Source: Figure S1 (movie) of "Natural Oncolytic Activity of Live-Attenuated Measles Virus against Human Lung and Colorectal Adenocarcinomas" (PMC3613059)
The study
The authors expose human lung and colorectal adenocarcinoma cell lines to the live-attenuated Schwarz vaccine strain of measles virus, and test whether it infects them and what it does to them, in culture and in tumour xenografts in nude mice.

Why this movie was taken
To follow the kinetics of infection and any effects on the cells in a colorectal line, Caco-2; a companion movie (Figure S2) shows A549 lung cells. The virus is recombinant for eGFP (MV-eGFP, MOI = 1.0), so green marks cells expressing the virus-encoded eGFP. In vitro infections used a 2 h exposure at 37°C, then fresh medium, not renewed. Single panel, bright field (grey) merged with fluorescence (green). One image every 15 min for 72 h; printed clock is days:hours:minutes, partly cut off at the right edge. Scale not given.

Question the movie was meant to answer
Does eGFP signal appear in the culture, when and where, how does it change over time, and what happens to the shape and attachment of the cells?

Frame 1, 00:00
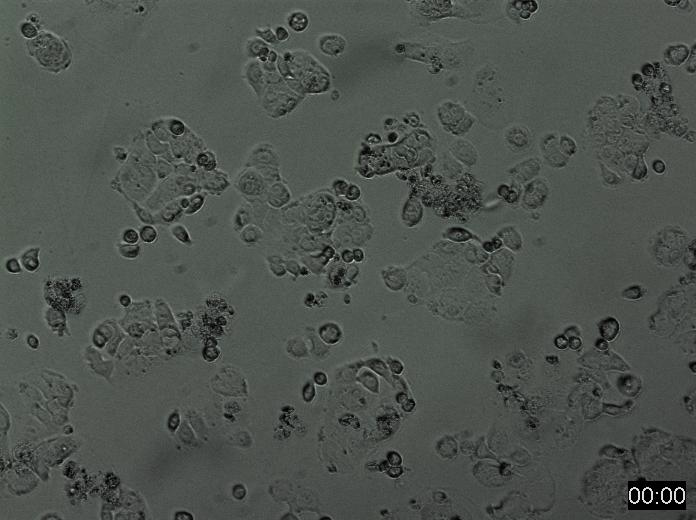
The culture is a sparse epithelial one, taken from the file order to be Caco-2, in which colorectal carcinoma cells grow as flat islands separated by bare substrate. Such cells normally hold together through E-cadherin junctions and spread by gripping the substrate. Here most islands are well spread, with thin cells and visible borders between neighbours, so adhesion is largely intact. Single round cells sit beside or on them, either loosely attached, dividing or dying; one image cannot say which. Dark granular clumps are probably dead cells and debris, so some death already exists at the start and should not be credited to the virus.

Measles virus attaches through its H protein and enters when F fuses its envelope with the cell membrane. From other work, vaccine strains can use CD46, and nectin-4 on epithelial cells. The viral polymerase then transcribes the RNA genome in the cytoplasm, including the eGFP gene, so eGFP reports viral gene expression rather than mere binding. H and F on an infected cell's surface can also fuse it with neighbours into a syncytium, which crowded islands would favour.

No eGFP is detectable yet, as expected before viral protein accumulates. The test is whether signal appears, spreads within islands, and precedes rounding or detachment.

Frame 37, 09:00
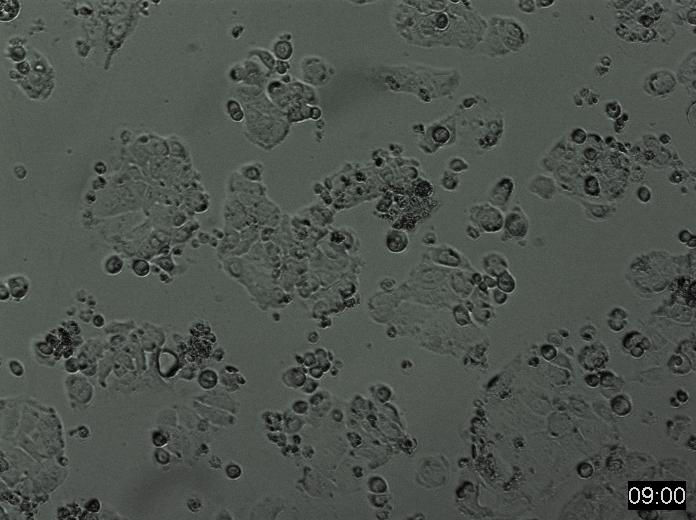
The cells are spreading, moving and dividing, with some probably dying, and no viral gene expression is detectable at 9 h. The central island flattens and joins the small group beside it by about 4 to 6 h, and the scattered cells in the lower right give way to a broad thin sheet. Spreading like this needs actin-driven protrusion and working substrate adhesion, so the culture as a whole is not detaching. Borders look fainter in the flattened islands, but thinning alone could explain that; fusion is not shown.

Cells also proliferate. At the margin of the lower central island a rounded cell splits into two equal bodies between 4:00 and 4:30. In the small group just above it, one cell divides at about 6:30, and two neighbouring rounded cells each split between 8:00 and 8:30, leaving a cluster of little spheres. Rounding to a sphere followed by an even split within half an hour is mitosis, not apoptotic blebbing. Small round bodies also increase around other margins, and some of those may be dead or loosely attached cells.

The absence of eGFP fits a lag while the viral polymerase transcribes and reporter accumulates, probably still below detection. Continued division argues against strong early toxicity, although death was present at the start and there is no uninfected control here.

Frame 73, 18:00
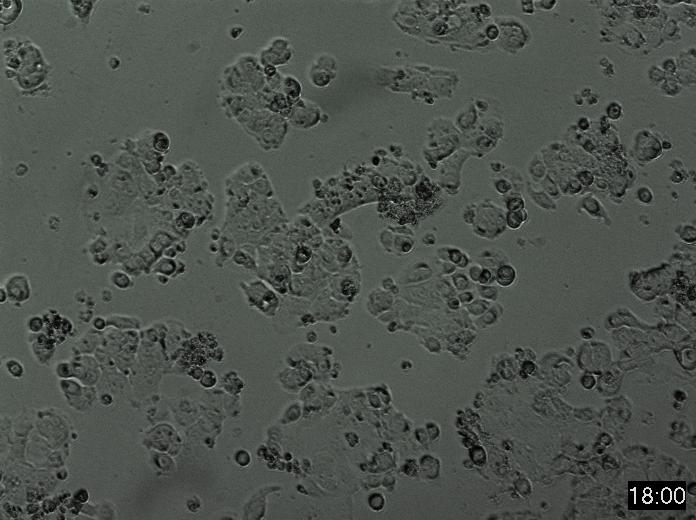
The islands keep rearranging and their cells keep dividing, and no viral gene expression is detectable at 18 h. The island in the lower centre broadens into a thin sheet with thicker cells at its rim. From about 12 h, a thin cell process bridges the granule-laden central island and the small group beside it. That island's smooth, concave free edge by 18 h suggests actomyosin tension between anchored points.

The cluster of daughter cells below the central islands settles from about 10:30 into flattened cells that join the island beneath, so they were viable and re-attached after mitosis. In the central island a flat cell rounds up at about 13:30 and splits at about 14:15, and its daughters stay beside each other. A larger rounded cell nearby becomes lobed at about 12 h without clearly separating, then flattens into a granular mass; whether it completed division is unclear. Proliferation, as well as spreading, is therefore enlarging the islands.

Dense round bodies persist at many margins, so some death probably continues. Without eGFP, or clustered nuclei in a shared cytoplasm, the flat island centres are better explained by spreading than by fusion. Infection may still be in its lag, or reporter levels may be below detection.

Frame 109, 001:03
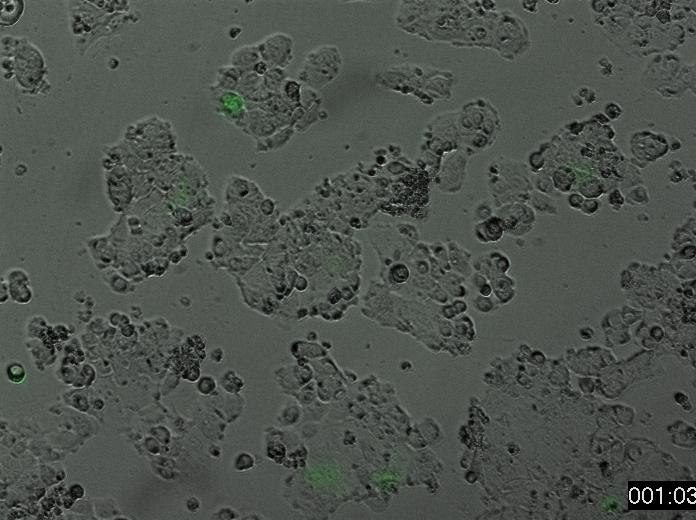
The virus is now expressing its genes in a minority of cells, ending the lag. Faint eGFP appears by about 21 h at the margin of the upper island and in the flat sheet of the lower central island, then strengthens. By 25 to 27 h it also shows in the left, central and right-hand islands. Because these islands are separated, the staggered onset probably reflects independent infections with different entry times or replication rates, rather than cell-to-cell spread.

The upper focus becomes compact and bright, whereas the lower patches are diffuse, as expected if reporter fills thin, spread cytoplasm. Syncytia are possible, but clustered nuclei are not resolved. An isolated cell at the far left gains a bright rim by 24 h, but it was already round at 18 h, so its rounding cannot be credited to expression; dying-cell autofluorescence is possible.

Expressing islands remain attached. The left island's edge retracts into a notch near 27 h, while the central gap closes, so contraction and spreading coexist.

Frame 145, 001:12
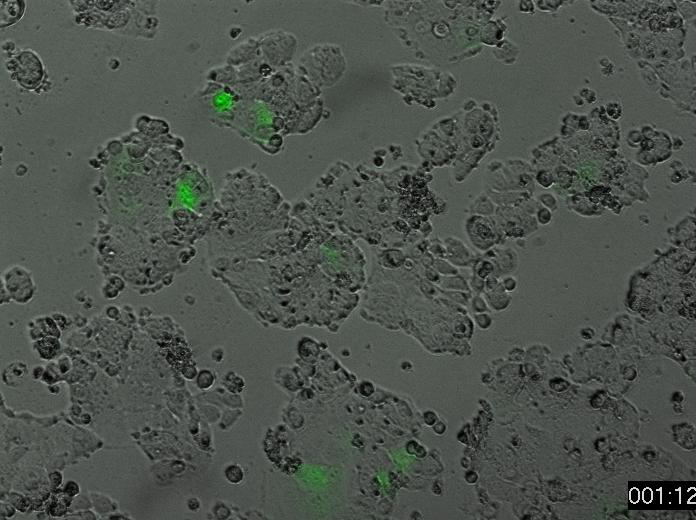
Viral gene expression is rising within infected cells and reaching new cells, while the expressing islands stay attached. The left island's eGFP focus strengthens steadily from 27 to 36 h, as expected when newly made viral genomes serve as templates for more transcription; the central and right-hand foci stay weak. New patches appear near the upper focus from about 30 h, in the upper part of the left island by about 34 h, and faintly in a separate island at the top by about 35 h. They could be late primary infections; local spread is possible for those beside older foci. Separate foci argue against one freely mixed syncytial cytoplasm in these islands, but smaller fusions remain possible.

The isolated expressing cell at far left probably dies. From about 27 to 31 h it swells to roughly one and a half times its width and becomes a pale ghost with its reporter spread through it. It keeps that signal until about 34:15, then loses it within half an hour. Swelling followed by sudden loss fits oncosis, in which the membrane finally ruptures and eGFP escapes. Expression came first by about four hours, but the cell was already round at 18 h, so a viral cause is unproven.

The left island's notch fills in by about 30 h, so that retraction was reversible. Rounded cells gather at its top by 36 h, away from its brightest focus, so expression and rounding are not yet linked.

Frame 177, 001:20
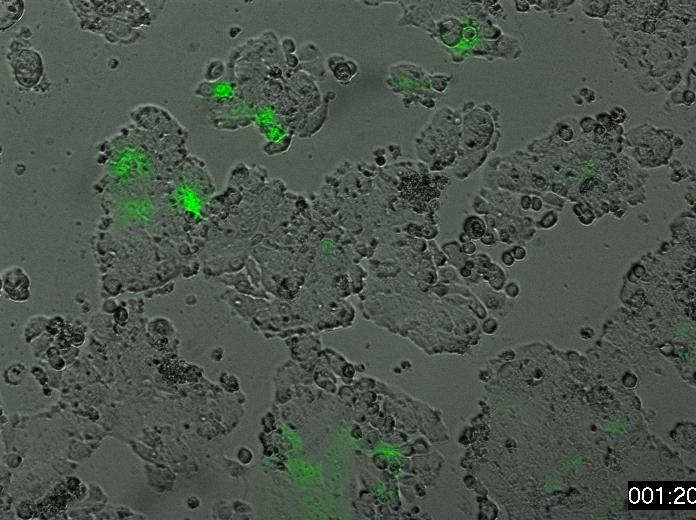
Viral gene expression is recruiting more islands while strengthening in earlier foci. In the left island, the faint upper area intensifies steadily from 36 h into two neighbouring patches, with the older focus still separate; this could be local spread or slower replication in cells already infected, and does not establish a syncytium. The top island brightens strongly from its faint start, the small island right of the upper island becomes positive by about 39 h, and faint patches follow in the lower-right sheet by 41 to 44 h. Substrate separates that small island from other expressing cells, so a late primary infection or virus carried through the medium fits better than direct cell contact.

In the upper island, the second focus condenses at about 43 h as the margin beside it draws inward, so expressing cells there are probably contracting, though still attached. eGFP-negative cells round up too, but several of them are dividing: in the upper island's far lobe one rounded cell splits in two at about 40:30 and another at about 42:45, and right of centre one splits at about 43:45. Mitosis in this window shows that uninfected or undetected cells are still healthy enough to proliferate. Other rounded cells nearby do not visibly divide. The left island's rounded top cells have flattened again, so rounding alone marks neither infection nor death.

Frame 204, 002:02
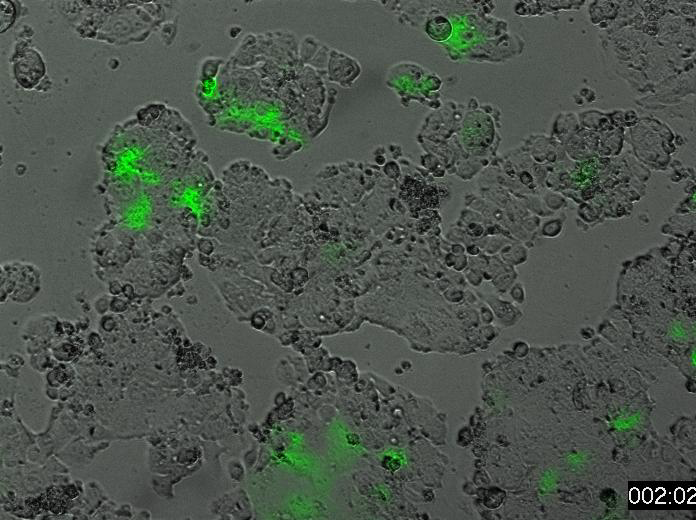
Infected cells keep accumulating viral gene product, and expression is extending locally, without general detachment. In the upper island, weak signal between the two lower foci fills in from about 47 h, making a continuous band along the margin by 50 h. Passage between touching cells, local fusion, or slower replication in already infected neighbours could explain this; nuclei are too unclear to choose. The left island's three foci brighten but remain distinct, arguing against one shared cytoplasm. The rounded lobe right of the upper island turns faintly positive from about 47 h.

In the lower central island, signal gathers around a dark, rounded body by about 49 to 50 h, probably an expressing cell contracting or dying, though overlap is possible.

Negative cells right of centre re-spread into a sheet, and the upper island's rounded far lobe flattens, so those roundings were reversible. Meanwhile the eGFP-negative lower-left sheet retracts, opening gaps, so contraction still does not require detectable expression.

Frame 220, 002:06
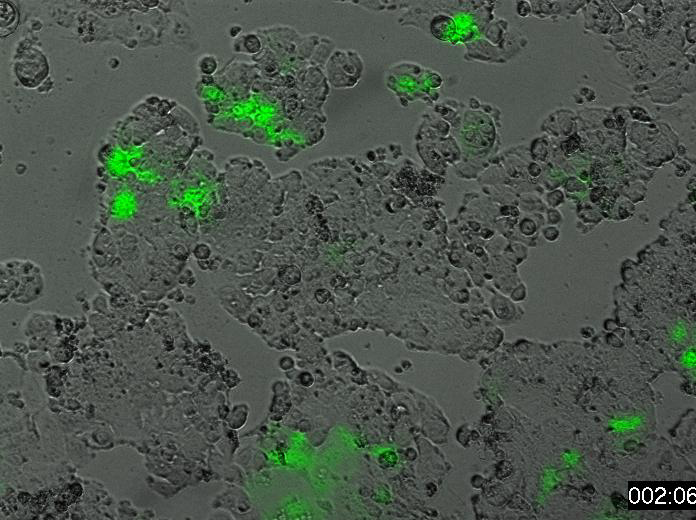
Some infected cells are now contracting and one has probably ruptured, while viral gene expression stays strong and the islands remain attached. In the left island the lower focus goes from a diffuse patch to a compact, bright one by about 54 h, as if the expressing cell drew in and concentrated its reporter; the neighbouring focus instead becomes lacy, with short branches, which could be thin processes or reporter in adjoining cells. The three foci still have not merged.

In the upper island, a round, bright expressing cell at the outer end of the margin loses its reporter between 54:15 and 54:30, and a small dark granular body remains in its place. The cells beside it do not brighten to match, and the island's total signal falls by about a tenth, so membrane rupture with leakage fits better than fusion; detachment of part of the cell is the alternative. Its neighbours' continuous expressing band persists. The focus in the island at the top condenses late. Faint signal has appeared in the upper island's interior since about 51 h and is strengthening, so expression may be extending inward.

In the right-hand island the weak focus spreads into a wider, uneven area as rounded cells gather around it. Its peak falls slightly but its total rises, so reporter is spread among more or rearranged cells rather than lost. The lower-left sheet partly closes its gaps, so that retraction was reversible too.

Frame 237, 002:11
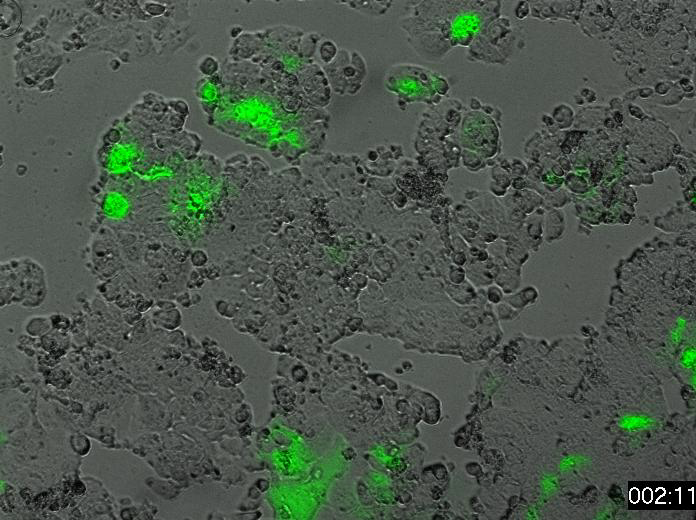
Infected cells are changing shape in opposite ways while viral gene expression continues, and the islands still hold together. In the lower central island, the broad diffuse patch draws into a brighter, angular area with concave edges, mostly after 57 h. Contraction between anchored points would concentrate the reporter this way; continued synthesis may add to it. A syncytium could look similar, but nuclei are unresolved. The same island's largely eGFP-negative outer rim also retracts into a thick lobe.

In the left island, the lacy focus resolves into a compact body and one thin strand reaching toward the inner focus, probably a process or a compressed cell. That inner focus spreads and turns granular, consistent with extension into neighbours or with infected-cell spreading.

The upper island's interior signal strengthens. The right-hand island's reporter keeps rising, by about half since 55 h, and resolves into strands around rounded cells, so expression there is extending or accumulating despite the crowding. Beside the compact top focus, a round, eGFP-negative cell re-spreads by about 56 h, so contact with an expressing cell does not commit it to death.

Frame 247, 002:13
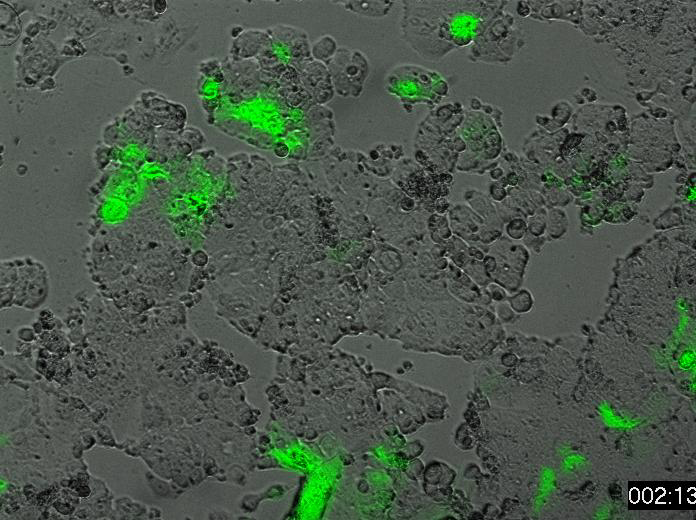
Infected cells in the left island have probably just opened a connection, and may have fused. After hours of separation, reporter fills much of the weakly labelled zone between the upper and lower outer foci in one 15-minute step, between 60:15 and 60:30, joining them into one band by 61 h. The upper focus thins and dims to about half as the gap brightens. Redistribution of existing eGFP explains that better than new infection and synthesis, which took many hours elsewhere. H and F opening a pore between neighbours would let cytoplasm mix. In airway epithelium, cytosolic GFP flows rapidly into adjacent cells through such pores without syncytia forming [PMC6879720], so a pore need not mean full fusion; an infected cell sliding into the gap is the other alternative, since membranes and nuclei are unresolved. The separation I cited against a shared cytoplasm no longer holds for these two foci, while the inner granular focus still looks distinct.

In the lower central island, the expressing patch narrows into a bright strap with a dark gap beside it, so tension is now probably pulling it off neighbours or substrate. A round body appears at the upper island's expressing margin by about 61 h, perhaps a cell rounding or being extruded.

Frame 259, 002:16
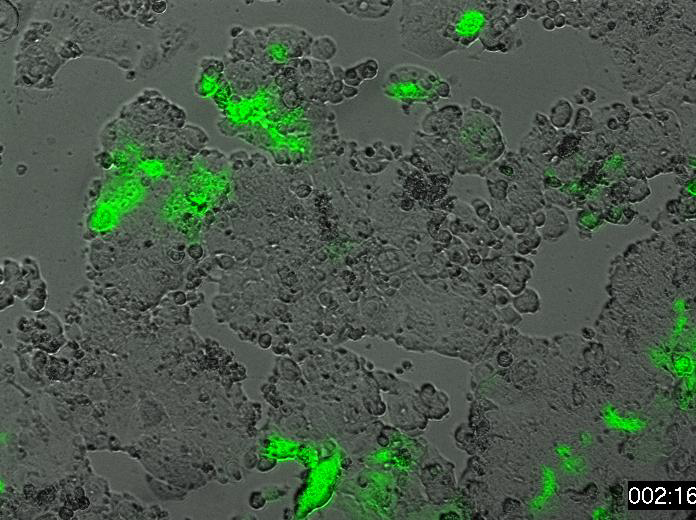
The connected state proposed in the left island is lasting: reporter still fills the outer band after about three hours, as shared cytoplasm would allow, though overlapping infected cells are not excluded. The strand beside it rounds into a compact body, while the inner granular focus remains separated by a darker zone, so any fusion still looks local.

In the upper island, the smooth expressing band becomes jagged and streaked from about 62 to 63 h, suggesting tension folding or tearing infected cells. The round body at its margin loses its prominence, so extrusion is not supported. The lower central strap tapers and recedes at its outer end, consistent with contraction and partial release from its anchorage.

eGFP-negative cells are changing too. The upper island's far lobe breaks into a chain of round bodies at about 62 h, and one of them appears to split in two at about 62:30, so division accounts for at least part of this. The small island at far left rounds into separate lobes, and the central sheet's smooth lower edge becomes beaded. Apoptosis is possible for some of these, but earlier roundings were mitotic or reversed; undetected infection, medium depletion or bystander effects could contribute.

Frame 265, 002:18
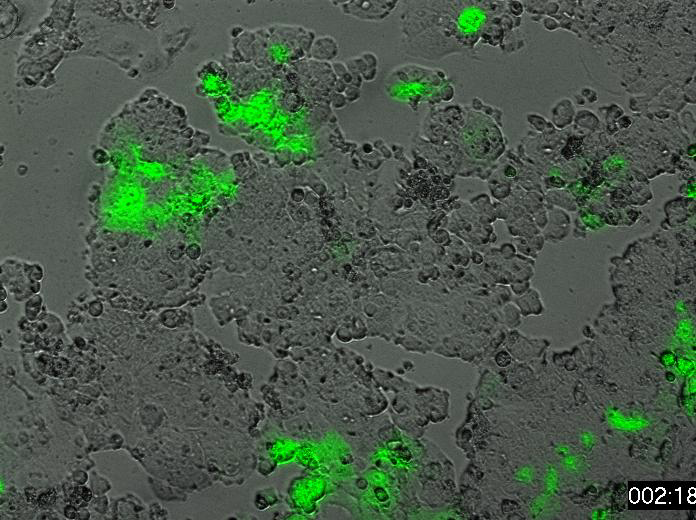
The left island's proposed fusion has probably extended to the inner granular focus, so the separation I cited as keeping fusion local no longer holds. From about 64:30 to 65:15 the compact outer end disperses while reporter fills the darker zone beside it, leaving one continuous expressing area that persists to 66 h. This is again faster than new infections became visible elsewhere, so cytoplasmic mixing through F-driven pores fits best. Re-spreading of the contracted cell over its neighbours remains possible: nuclei are unresolved and small dark gaps persist.

In the lower central island, the strap bends, shortens and ends as a rounded body, as if losing its anchorage. Diffuse reporter appears beside its upper end from about 65 h, perhaps from fusion or spreading of a neighbour; leakage is less certain. In the lower-right sheet, one elongated focus breaks into separate patches, and a faint new one appears beside it.

The upper island's negative far lobe becomes less beaded and partly flattens, arguing against wholesale apoptosis there.

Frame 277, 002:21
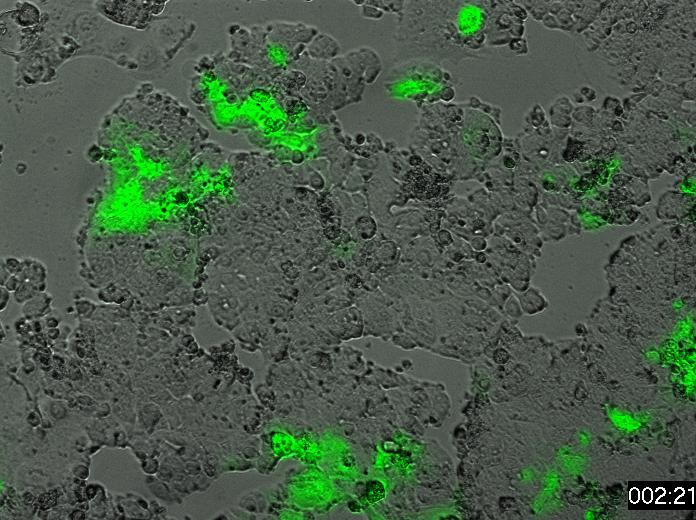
Infected cells in the left island's inner zone are now probably deteriorating, while the outer expressing band stays bright and smooth. Dark round bodies accumulate among the inner cells from about 67:30, and the reporter there thins into a granular mesh around them. Blebbing or vacuolation of dying, perhaps fused, cells would do this; negative cells piling on top could look similar. This unequal texture also weakens my claim that the inner and outer zones share one well-mixed cytoplasm.

Faint eGFP appears in this island's lower lobe at 66:15, within a single 15-minute step, and persists, sharply bounded along the border with the central sheet. Its quick onset suits leakage through a new, probably narrow pore, but it barely strengthens afterwards, so slow new infection remains possible.

In the lower central island, the infected cell or cells that had collapsed from a strap into a rounded body re-spread over the substrate as a broad, flat patch between about 66 and 68 h, still expressing. That contraction was therefore reversible and not terminal. Nearby, an expressing cell instead rounds up into a dark-rimmed, granular body by about 68 h, perhaps dying. Expressing cells at the far right also flatten into a broader patch, and the upper island's negative lobe smooths out, so rounding still has no single outcome.

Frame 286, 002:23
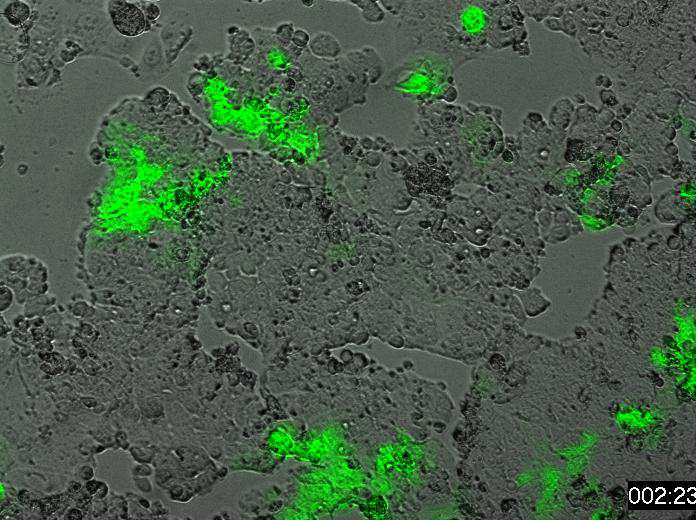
Infected cells are still expressing viral genes near the end of the recording, and reporter is edging into neighbouring cells without general detachment. Faint eGFP appears in the central sheet just across the left island's border by about 70:30 and persists; a faint patch also emerges in flat cells beside the upper island's expressing end by about 71 h. Direct cell-to-cell passage or small fusion pores fit these positions, but delayed primary infection remains possible. In the lower central island, the re-spread cells and the diffuse patch above them become one continuous expressing area by about 70:15, by contact or by fusion.

In the left island, the inner granular mesh draws into a narrower, tapering streak around dark bodies, which supports contraction and deterioration there. The bright elongated cell in the lower-right sheet likewise shortens and turns ragged among dark bodies by about 71 h. The lower lobe's signal stays faint, so free mixing with the bright cells is unlikely.

In the small island right of the upper island, a thin, fainter expressing sheet has been fanning out over the substrate since about 69 h, while the brightest part draws out to a point; infected cells can still spread. Negative cells bordering the lower-left gap round up. Damage therefore looks local and uneven: by about 71 h, most cells remain attached and lack detectable expression.

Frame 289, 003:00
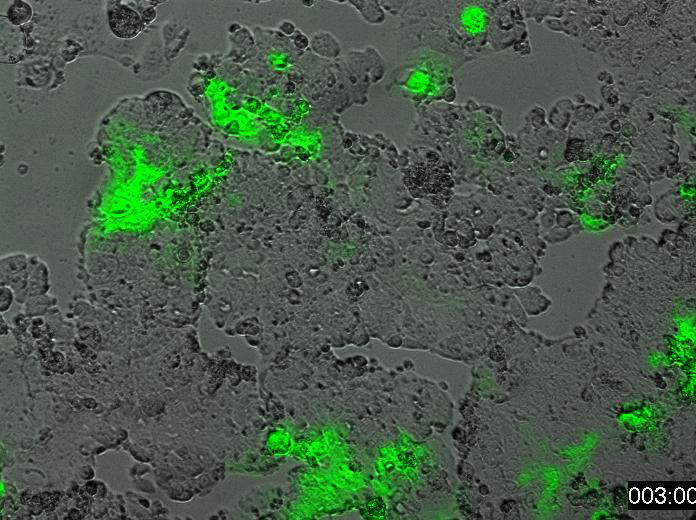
Infected cells keep expressing viral genes at 72 h while contracting locally, and no wave of detachment follows. In the small island right of the upper island, the brightest cells pull in their pointed process over the last 45 minutes, and their reporter becomes a compact, round focus; actomyosin tension or loss of grip would do this. The fainter sheet on the far side stays spread and brightens, so contracting and spreading expressing cells sit side by side.

In the upper island, dark gaps and rounded outlines become clearer within the expressing band, consistent with its cells separating or blebbing. The left island's inner streak tightens further around dark bodies. Faint reporter in its lower lobe and in the central sheet barely changes, so neither behaves like a wide fusion pore with a bright cell.

eGFP-negative cells in the central sheet and by the right-hand gap also round up, and earlier roundings of that kind were often mitosis, so rounding is still not specific to detectable expression. Infection is clear but patchy, with detectable reporter over about a sixth of the field; cell killing by the virus remains unproven here without an uninfected control.

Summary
Measles virus fuses with a cell and transcribes its genome in the cytoplasm, so eGFP reports viral gene expression; H and F can then fuse infected cells with neighbours. Here the epithelial cells, probably Caco-2, spread and divide from sparse islands toward a nearly continuous sheet over 72 h, although some died from the start. No expression was clear until about 20 to 21 h. By 27 h several separate islands were positive, probably from independent infections, and new foci kept appearing through 44 h and later. Foci brightened and enlarged, joining along the upper island's margin by 50 h. In the left island, reporter filled gaps between foci at 60 to 61 h and 64:30 to 65:15, mostly within 15-minute steps, probably through fusion pores, although nuclei were never resolved. Two expressing cells lost their reporter abruptly, an isolated swollen one at about 34:30 and a round one in the upper island at 54:15 to 54:30, probably by rupture. Other expressing cells contracted, and dark round bodies gathered among some after 67:30, but the lower central strap collapsed and then re-spread. Negative cells that rounded often divided or flattened again. At 72 h most cells were attached and lacked detectable eGFP.

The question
The movie answers this partly. It clearly shows eGFP appearing: none at 00:00, scattered foci at 001:12, brighter foci in more islands at 002:06, and larger expressing areas at 002:18 and 003:00. Detectable reporter covers about 0.4% of the field at 27 h, 6% at 002:02 and 16% at 003:00. Enlargement within islands suggests local spread, but late primary infections also contribute. The effect on cells is less clear. Some expressing groups become compact, as in the top island between 001:12 and 002:18, the left island's inner zone deteriorates by 003:00, and two expressing cells probably rupture. No general detachment follows by 72 h. Negative cells round up too, many of them to divide, and without an uninfected control or a death marker, viral killing is unproven.

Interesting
1. The central island's weak focus, visible at 001:12, is no brighter at 003:00, while the left island's focus grew strongly. This could mean restricted replication, perhaps through interferon, or defective genomes. The contrast is clear; the cause is a guess. Blocking interferon signalling with ruxolitinib and measuring viral RNA per cell would test it.

2. Reporter joins the left island's foci in sudden steps, after many hours of separation, while a donor focus dims. Cytoplasmic connection is likely, but whether it is full fusion is open: in airway epithelium, GFP flows between infected cells through pores without syncytia [PMC6879720]. Movement of infected cells is also possible. A membrane and nuclear label, with and without a fusion-inhibitory peptide, would distinguish them.

3. Bright expression largely stops at the left island's borders with its lower lobe and the central sheet, despite contact. Receptor differences, junctional barriers or antiviral signalling could limit spread; Caco-2 cells are reported to express nectin-4 [PMC4835780], and in airway epithelium interferon-independent processes also limit spread [PMC10580916]. The border is fairly clear, though faint signal crosses it; the mechanism is unknown. Staining nectin-4, CD46 and E-cadherin after imaging, plus nectin-4 knockdown or overexpression, would test this.

